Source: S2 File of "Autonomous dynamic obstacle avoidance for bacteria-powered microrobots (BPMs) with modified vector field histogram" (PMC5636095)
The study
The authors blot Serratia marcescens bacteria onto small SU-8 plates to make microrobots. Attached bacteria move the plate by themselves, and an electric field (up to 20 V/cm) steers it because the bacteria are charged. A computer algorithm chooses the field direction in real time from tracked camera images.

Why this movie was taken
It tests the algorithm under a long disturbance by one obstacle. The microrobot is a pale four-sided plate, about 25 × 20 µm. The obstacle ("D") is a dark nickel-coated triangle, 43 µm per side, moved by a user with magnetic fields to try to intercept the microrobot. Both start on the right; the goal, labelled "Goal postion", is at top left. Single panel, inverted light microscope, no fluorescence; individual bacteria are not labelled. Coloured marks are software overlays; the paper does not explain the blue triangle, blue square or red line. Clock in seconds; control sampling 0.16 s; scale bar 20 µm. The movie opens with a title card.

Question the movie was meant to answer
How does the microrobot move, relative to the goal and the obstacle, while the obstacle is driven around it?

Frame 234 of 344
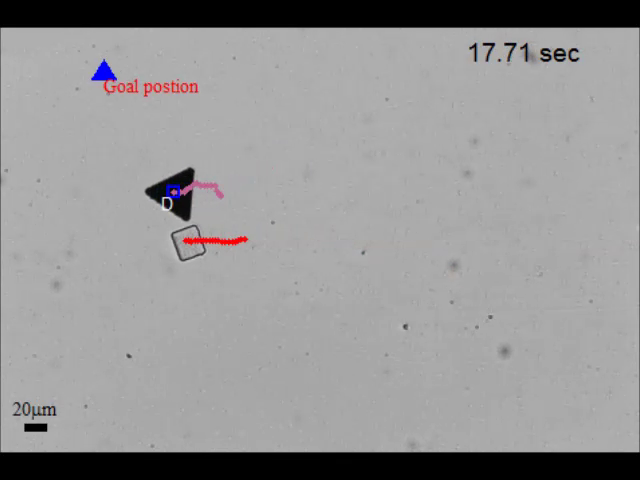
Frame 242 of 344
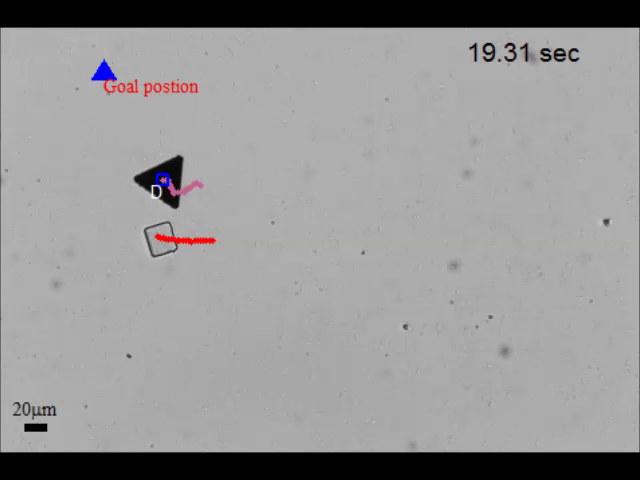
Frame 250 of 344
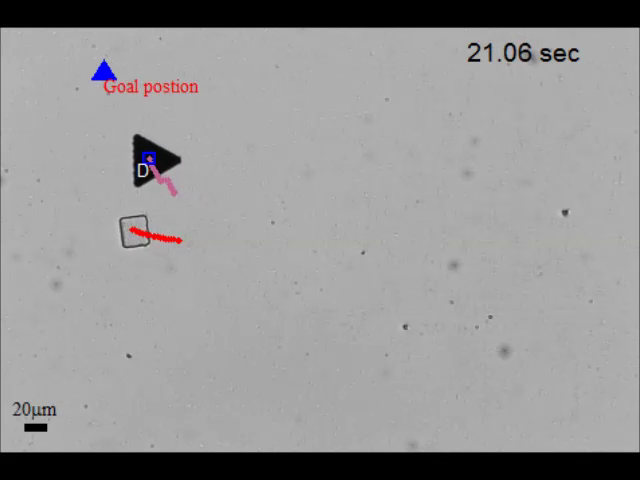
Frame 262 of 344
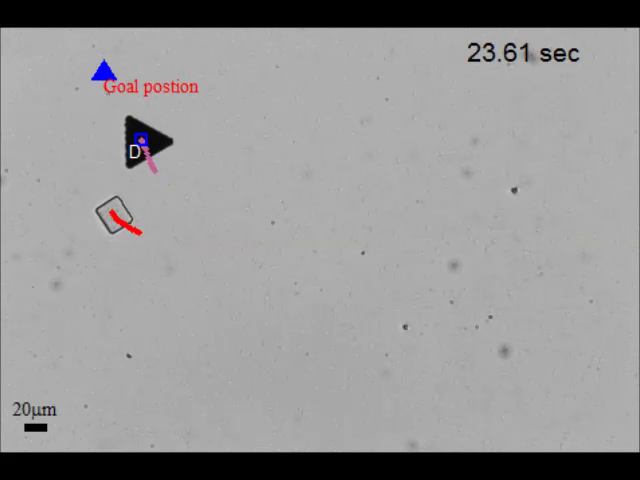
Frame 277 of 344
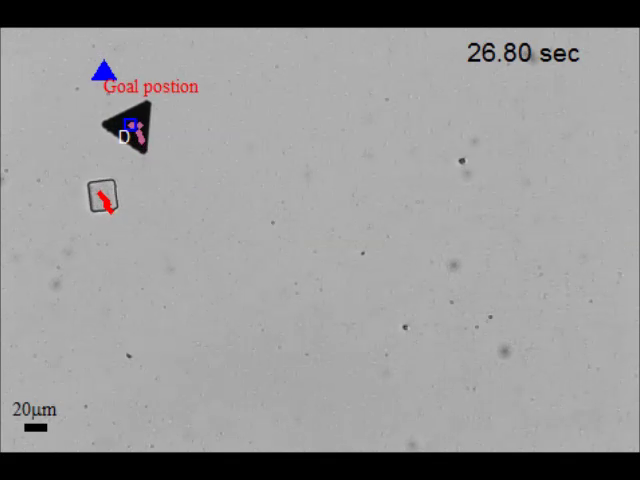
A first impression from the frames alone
The late slowdown looks like an added sideways push, not simple floor drag or a weaker field. Seen: between about 19 and 27 s the speck keeps about 17–20 µm/s while the plate falls to 6–7 µm/s. The loss is not equal in all directions. Near 18–19 s the plate moves at about two thirds of the speck's velocity in both components; by 24–26 s its component across the goal direction is about a quarter of the speck's, while its goalward component is still over half. The plate's heading is therefore some 20–25° steeper than the speck's. Known: uniform extra drag or a uniformly weaker field would slow the plate without turning it away from the speck. Inference: an added velocity of about 7–12 µm/s opposing the sideways motion fits better and could be opposing flagellar thrust. Local flow from the triangle is less likely, because the shortfall grows while the gap mostly widens. This narrows the notes, which left floor drag equally open.

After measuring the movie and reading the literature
A sideways self-push slows a bacteria-powered plate
In one plate in one movie, a late slowdown is better explained by an added velocity of roughly 5–9 µm/s (possibly from the plate's own bacteria) than by extra drag or a weaker field alone, because the plate shot off at nearly full speed as soon as the steering field reversed.

First, the limits. This is one plate, one slowdown and one distant tracer in one movie. There is no field-off interval, no measure of plate height and no tracer beside the plate, so the source of any added push is untested.

The plate, coated with Serratia marcescens, is steered by an electric field and slows sharply between 19 and 27 s. The observation holds: against a drifting speck, its x-velocity ratio falls from 0.71 to 0.17–0.33 while its y ratio stays at 0.6–0.9, and its heading becomes 27–33° steeper. The controller itself reduced Ux from -20 to about -14 V/cm, which explains part of the loss. Both objects also respond about half as strongly per volt in y.

Fig 10b supplies a decisive test of simple scaling. At 26.8 s the command flips. Extra drag or a weaker field should leave the plate equally feeble in the new direction; instead it goes from -3.6 to +25 µm/s, while the speck goes from -16.6 to +28. Across about seven flips the plate fits 0.96±0.03 µm/s per V/cm plus +7.1±0.5 that does not reverse; the speck has no such offset. So an added velocity is very likely.

It is not the whole story. After the flip the offset is about 5 µm/s; just before it the shortfall was 9–11, depending on the gain. A drop that fast is not expected of steady thrust, and some release from the floor may have contributed.

The mechanism is inferred. Over 22–38 s a vector fixed to the turning plate fits better than one fixed to the chamber (AIC 390 against 476), as bacterial thrust should. In 22–31 s it does not, and a cross-coupled field matrix fits that window best before failing on the longer one. The triangle is an unlikely source: it was nearer when the residual was small, and motionless during part of the large residual. Field-squared flows or a local current remain possible.

The additive idea is not new: the source paper's Equation 2 is body-frame self-actuation plus field motion. Not stated there is that this plate seems to have needed several times the roughly 1 µm/s implied by Table S1, and that the value changed during the run. Of three other movies opened, none repeats the event: S3 has a wandering added velocity under a nearly constant command, though not locked to the plate's rotation; S1 shows none; S4 was not measured. What remains is a single new case of a known behaviour.

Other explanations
Linear scaling (floor drag, lost charge, weaker field) as the whole cause: about 5%; a fixed ratio fails at the reversal. Mixed cause, partial floor contact or sticking released at the flip plus a smaller added velocity of about 5 µm/s: about 25%; supported by the drop in shortfall at the flip and by the speck and an S1 plate apparently sticking at times. Field distorted by the nickel triangle: about 3%; linear in U so reverses with it, yet a free 2x2 matrix is the best fit for 22.2–31.1 s (AIC 151 vs 173 for the lab vector) with a large cross-term of 0.68; it fails over 22.2–38 s (AIC 497 vs 390). Field-squared effects near the triangle (induced-charge flow, dielectrophoresis): about 10%; these do not reverse, so the test does not exclude them; against, the triangle was nearest (47–54 µm) at 13.5–18 s when the residual was about 1–2.5 µm/s and at 70–76 µm when it was 8–9, and the residual is roughly perpendicular to the line of centres. Flow from the moving triangle: about 2%; it is still at 25.5–28.9 s. Local background flow: about 7%; the speck shows no offset but is about 300 µm away. The controller's own turn of the command is a true part-cause, not an explanation of the residual.

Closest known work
PMC5636095 (source, opened): nearest; same additive model and same kind of plate; differs in treating self-actuation as constant and not analysing this event. PMC7805739 (opened at relevant passages): review describing S. marcescens carpets on SU-8 squares steered by electric fields (Kim 2014; Kim and Kim 2016; Steager 2011), clockwise rotation (Wong 2014) and Darnton 2004 auto-mobile chips; same kind of self-propulsion; in the passages read, no mid-run change under a field. PMC1304020 (Darnton 2004, cited there, not opened). PMC5604384 (abstract only): multi-bacterium bead propulsion, different body, no field. Five searches gave nothing nearer; the electric-field engineering papers were not read. Left as new: one example of an added velocity that appears to change within seconds during a steered run.

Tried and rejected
The speck alone as field proxy: it stays put at about (497,165) px from 28.0 to 29.4 s while Ux flips, so it was probably stuck; surrounding pixels still change, so it is not a frozen frame; those intervals were excluded from its fit. Uneven clock steps (1,1,2 samples) produce false jitter before 15.96 s, where a linear clock was used. Plate detection fails from about frame 333 where goal text overlaps, so later frames were dropped. The y response per commanded volt is about half the x response, so the speck's heading is not the commanded heading. The fit within 31.2–35 s alone is ill-conditioned (x gain 2.2) and not used. A vector rotating with the plate in S3 was tried and failed.

